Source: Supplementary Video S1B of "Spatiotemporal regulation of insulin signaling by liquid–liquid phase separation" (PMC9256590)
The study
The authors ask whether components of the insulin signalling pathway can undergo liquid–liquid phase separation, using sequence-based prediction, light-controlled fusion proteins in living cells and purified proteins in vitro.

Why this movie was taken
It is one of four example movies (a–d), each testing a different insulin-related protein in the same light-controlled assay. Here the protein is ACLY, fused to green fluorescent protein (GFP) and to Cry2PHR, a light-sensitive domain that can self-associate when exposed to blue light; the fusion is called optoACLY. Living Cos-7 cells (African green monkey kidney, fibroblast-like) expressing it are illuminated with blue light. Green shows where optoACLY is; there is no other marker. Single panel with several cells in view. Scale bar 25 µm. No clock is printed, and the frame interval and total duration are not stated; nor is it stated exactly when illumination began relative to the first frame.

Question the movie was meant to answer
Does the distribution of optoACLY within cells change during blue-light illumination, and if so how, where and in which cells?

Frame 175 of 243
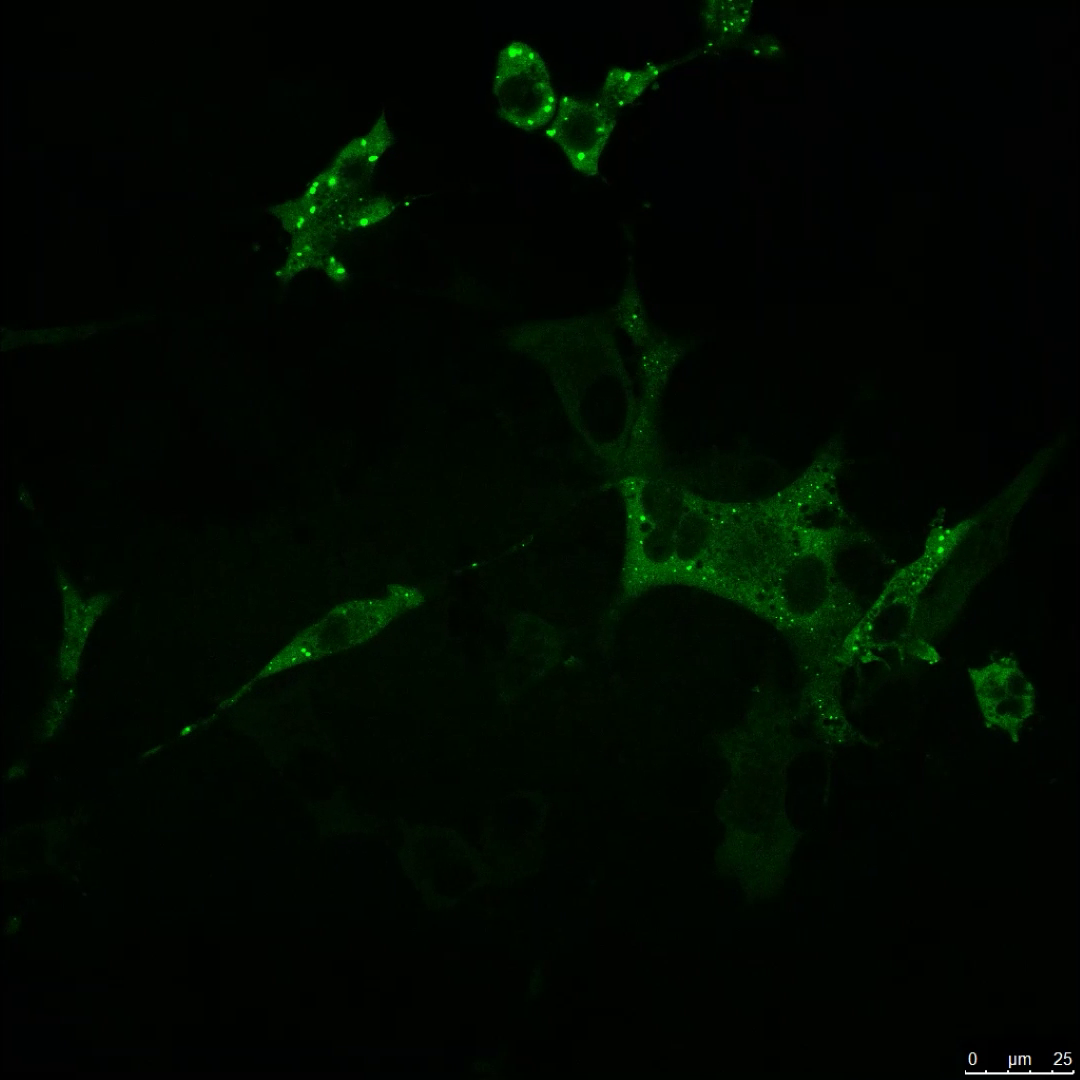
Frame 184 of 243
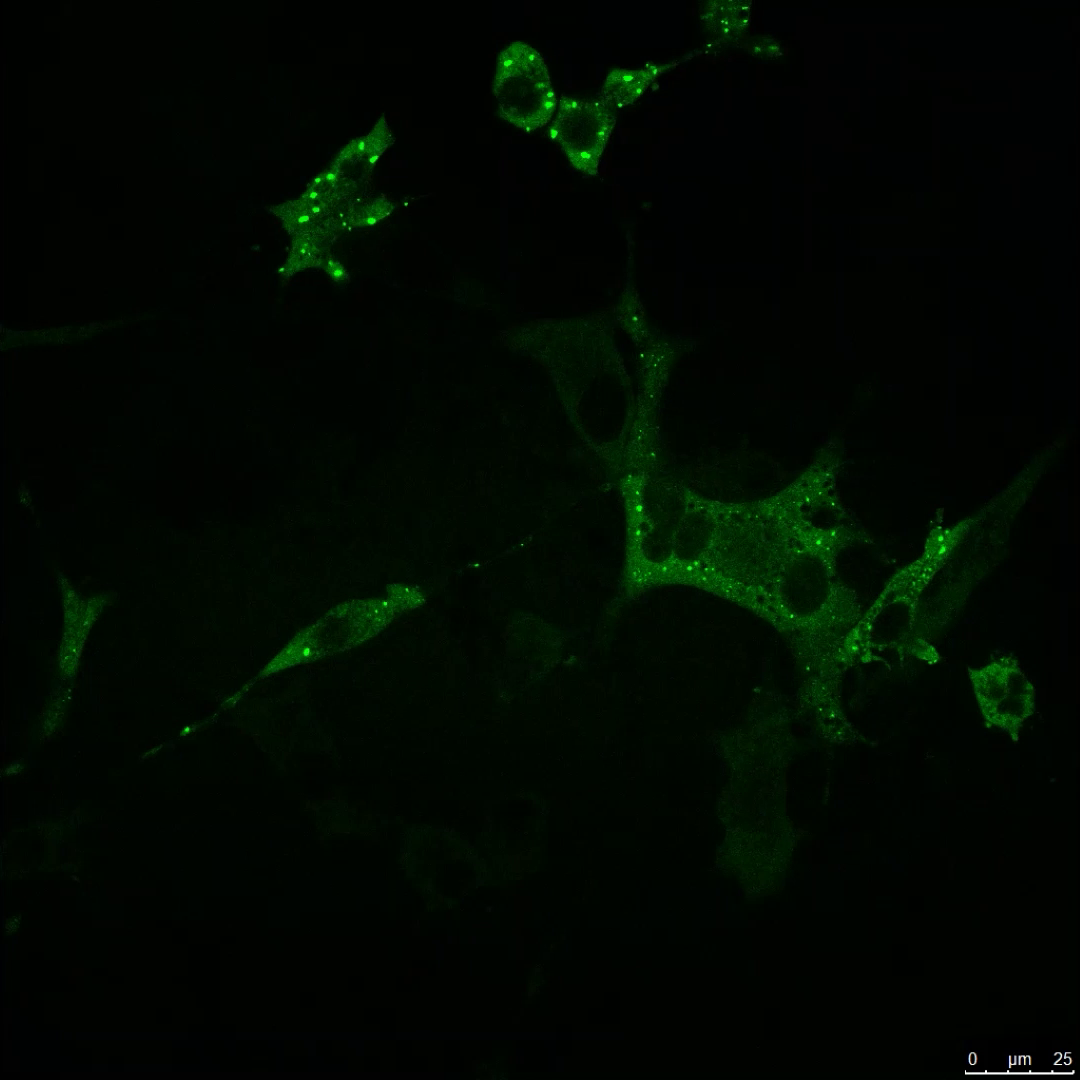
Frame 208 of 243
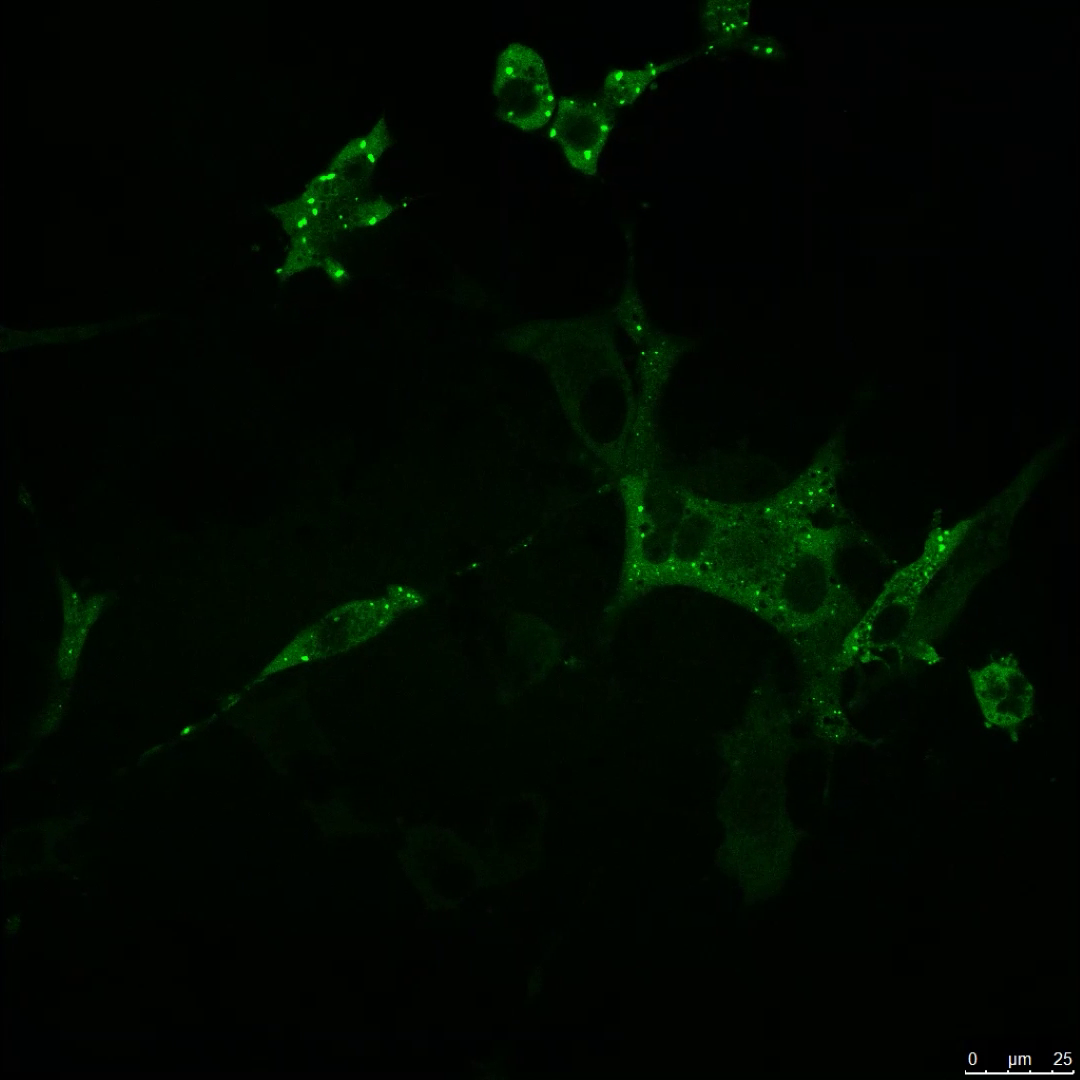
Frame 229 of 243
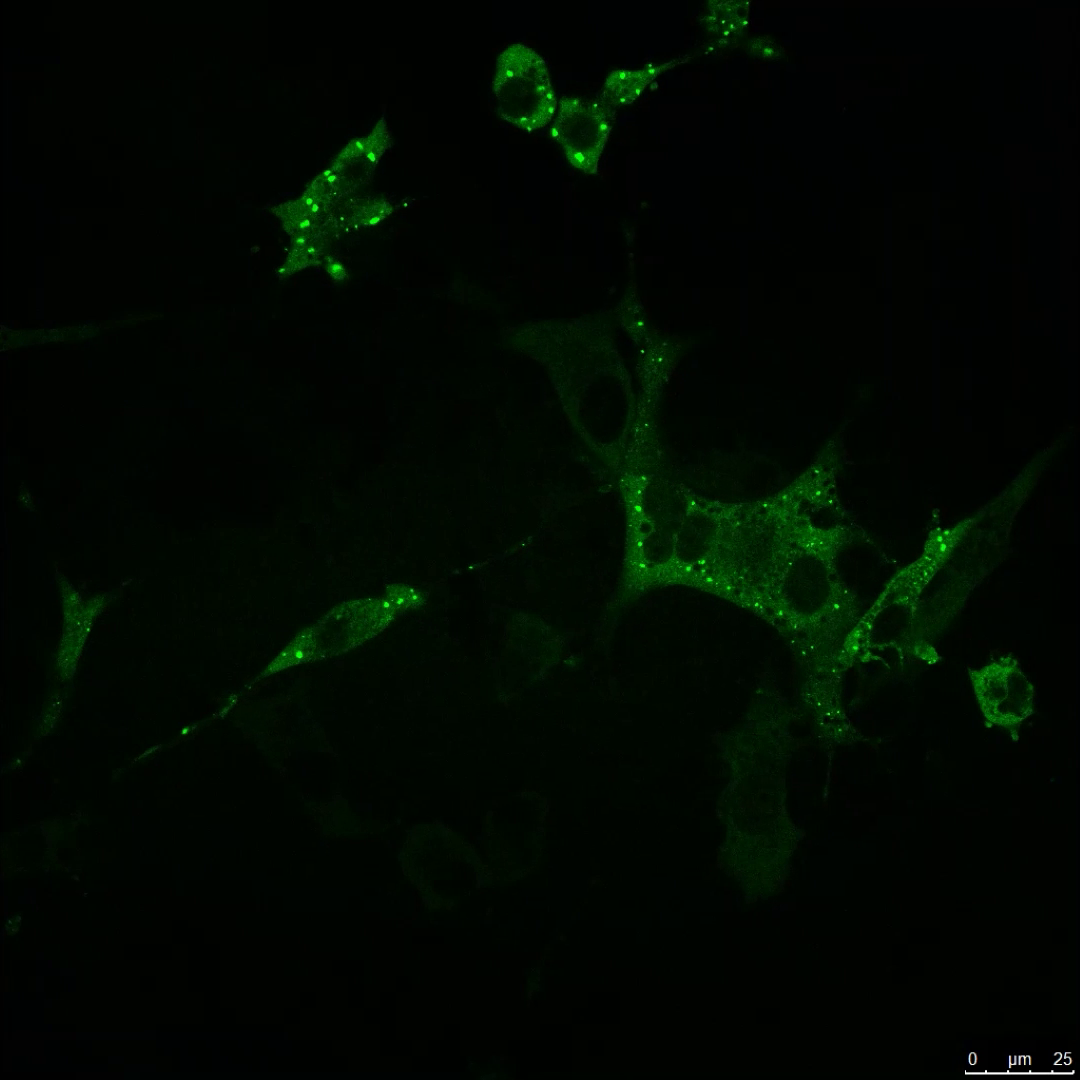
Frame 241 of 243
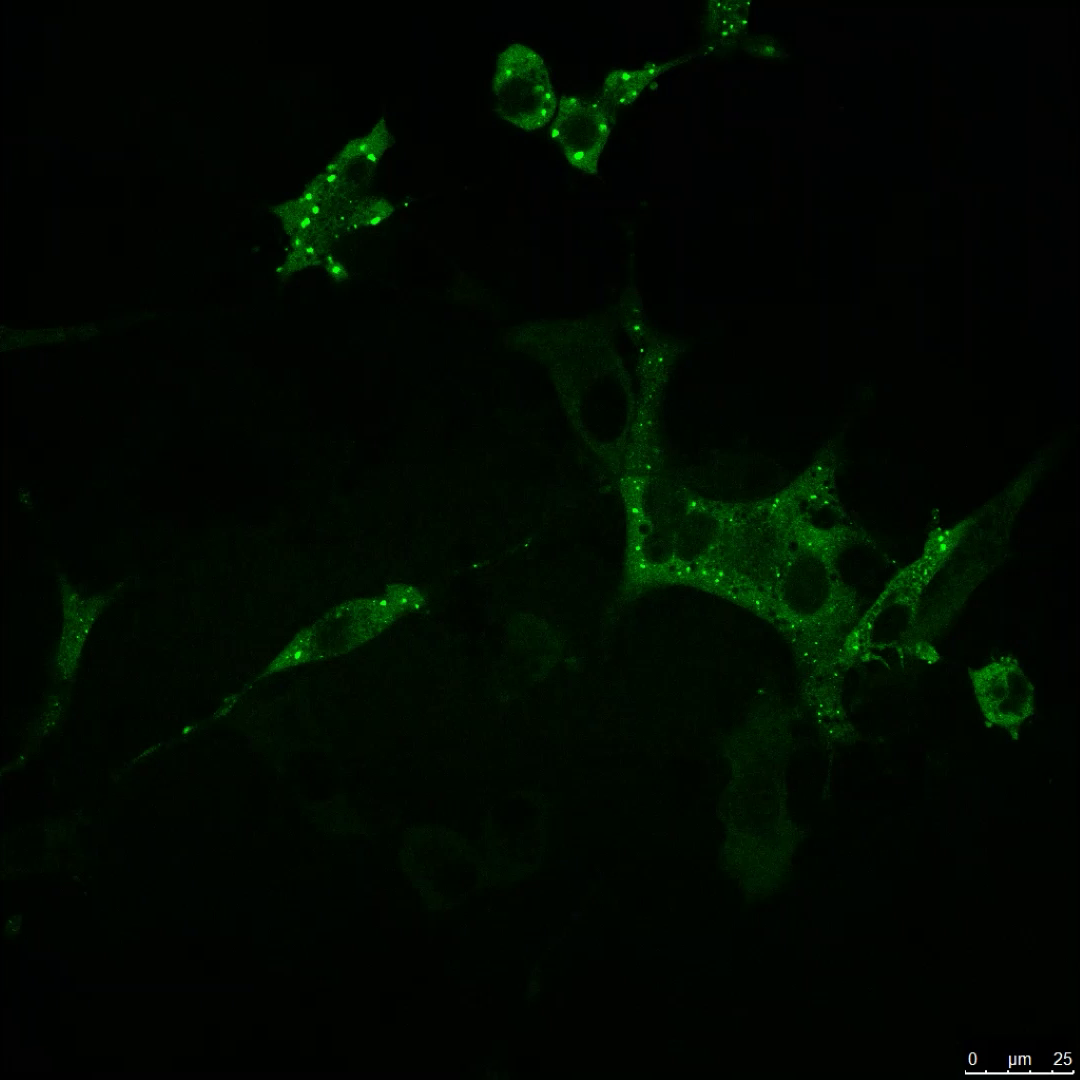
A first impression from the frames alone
Large assemblies touch, pivot and part, while younger ones in another cell merge. Frames and notes: in the compact group two large assemblies abut from about frame 199 to 230, form an elongated body, rotate and separate again. In the spindle-shaped cell two puncta merge near frames 173 to 185 with most of their signal kept. Established: low-viscosity droplets sharing an interface normally coalesce and round up. Inference: older assemblies may have become gel-like, may carry a surface layer or be enclosed or separated by membrane, or may only overlap in depth. One construct may therefore form bodies with different material states depending on age or cell condition.

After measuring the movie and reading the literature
Protein blobs that touch may join or part
When light-made clumps of the enzyme ACLY meet inside cells they sometimes join and round up, sometimes join and stay long, and sometimes part again, but these outcomes do not sort by how early a cell made its clumps, so the movie does not show that older clumps are harder.

What speaks against the finding comes first. The named pair in the compact cell approaches, turns and separates, but never forms one body: the valley between the two stays at or below 0.28 of peak and they remain separate objects throughout. Model discs in contact would give a valley above 0.5. It is a near miss, unless they met between sampled images; the file holds only 81 distinct images.

A better example occurs earlier in the same cell. At frames 172-181 two bodies appear as one, with a valley of 0.75-0.81 where two peaks are resolved, and at frame 184 there are two again with their original areas, 20 and 35 px before, 21 and 35 px after. A smaller pair there does the same at frame 163. So touching and parting is seen, though not where reported. Unchanged areas also fit two bodies passing at different depths.

The spindle merger is real and keeps its summed signal. Its elongated shape is not special: it lies at the middle of 877 size-matched measurements. The same cell shows one apparent touch-and-part, at frame 151.

The proposed contrast fails most clearly in the top ring-shaped cells, which have assemblies from the first frame. There two pairs join and become round, one going from aspect ratio 2.34 to about 1.1-1.2 within six images. Of 11 events inspected by eye, 2 join and round, 4 join without clear rounding, 3 touch and part, and 2 are unclear. These do not sort by early or late cell. Another 20 automated candidates were not viewed, and the age of single bodies was not followed.

This count also overturned my first reading, that joined bodies are generally arrested. Slow coalescence remains possible for the four unrounded joins, but the control makes their shape weak evidence: even the rod is only at the 73rd percentile for its size.

The source paper reports bleaching recovery of optoACLY to about half at two minutes, apparently in this compact cell, beside an unmerged neighbour. It does not describe contacts in the passages read. The nearest paper opened, on purified FUS, shows that arrested coalescence and bleaching recovery can coexist; here arrest is not established. What is left is a descriptive note of mixed contact outcomes. Depth, tethering and material state are untested; fast z-stacks with a known interval and half-bleaching across a junction would settle them. No contact was tracked in the other movies.

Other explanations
Slow or arrested coalescence of viscous or gel-like assemblies (about 30%): for, 4 of 11 events stay one body without clear rounding, and ACLY bleaching recovery is only about half at 120 s; against, 2 of 11 round up (f7 event: aspect ratio 2.34 to about 1.1-1.2 within six images), 3 of 11 part, and size-matched unjoined bodies have similar aspect ratios (that control pool may itself contain joined or touching bodies, and its area selection is coarse).
Age-dependent hardening as proposed (about 5%): the early-punctate ring cells fuse and round; age of single bodies was not tracked from birth.
Tethering to, or enclosure by, membrane or filaments (about 10%): would allow touch-and-part; no marker.
Imaging artefacts: drift and repeated frames handled; few saturated pixels; 6-8 px bodies, compression and defocus (ring f94 product blurs after f109) limit shape.

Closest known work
Nearest opened: PMC8811844 (passages): FUS LC condensates with arrested coalescence that still recover after bleaching (about 20 s). Same: recovery and failed rounding can coexist. Differs: purified protein, temperature trigger, contacts established; here arrest is not established. 
PMC9256590 (source; passages and figures opened): same construct, apparently same cell; bleaching recovery only. 
PMC8924231 (opened, passages): simulated partly fused aspherical bodies when strengthening outruns fusion. 
PMC11788481 (opened, passages): simulated kinetic arrest of fusion. 
PMC5482817 (opened, passages): fusion partner's oligomeric state and concentration govern CRY2 clustering. 
PMC10115795 (not opened; search abstract): homotetrameric ACLY core. 
What is left as new: only the description that contacts of optoACLY bodies have mixed outcomes in one movie.

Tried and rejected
My own first reading, that joined bodies in both cells are adhesive and arrested, is withdrawn: the size-matched control, 2 rounding events and 3 parting events speak against it as a general rule. I had also written that both joined bodies kept summed signal; shown only for the spindle. The rod rose from 3984 to 5871 to 8316, the second rise without a seen docking, so growth or focus change. Automated labels were wrong in places: the f169 compact event was called 'kept' and rounding, but is a touch-and-part. Rejected: a shared interface in the named pair; the f241 valley; a clean old/young split; drift. 20 of 30 automated candidates were not viewed. Badly centred spindle crops were redone. S1A second body dropped because its mask switched.

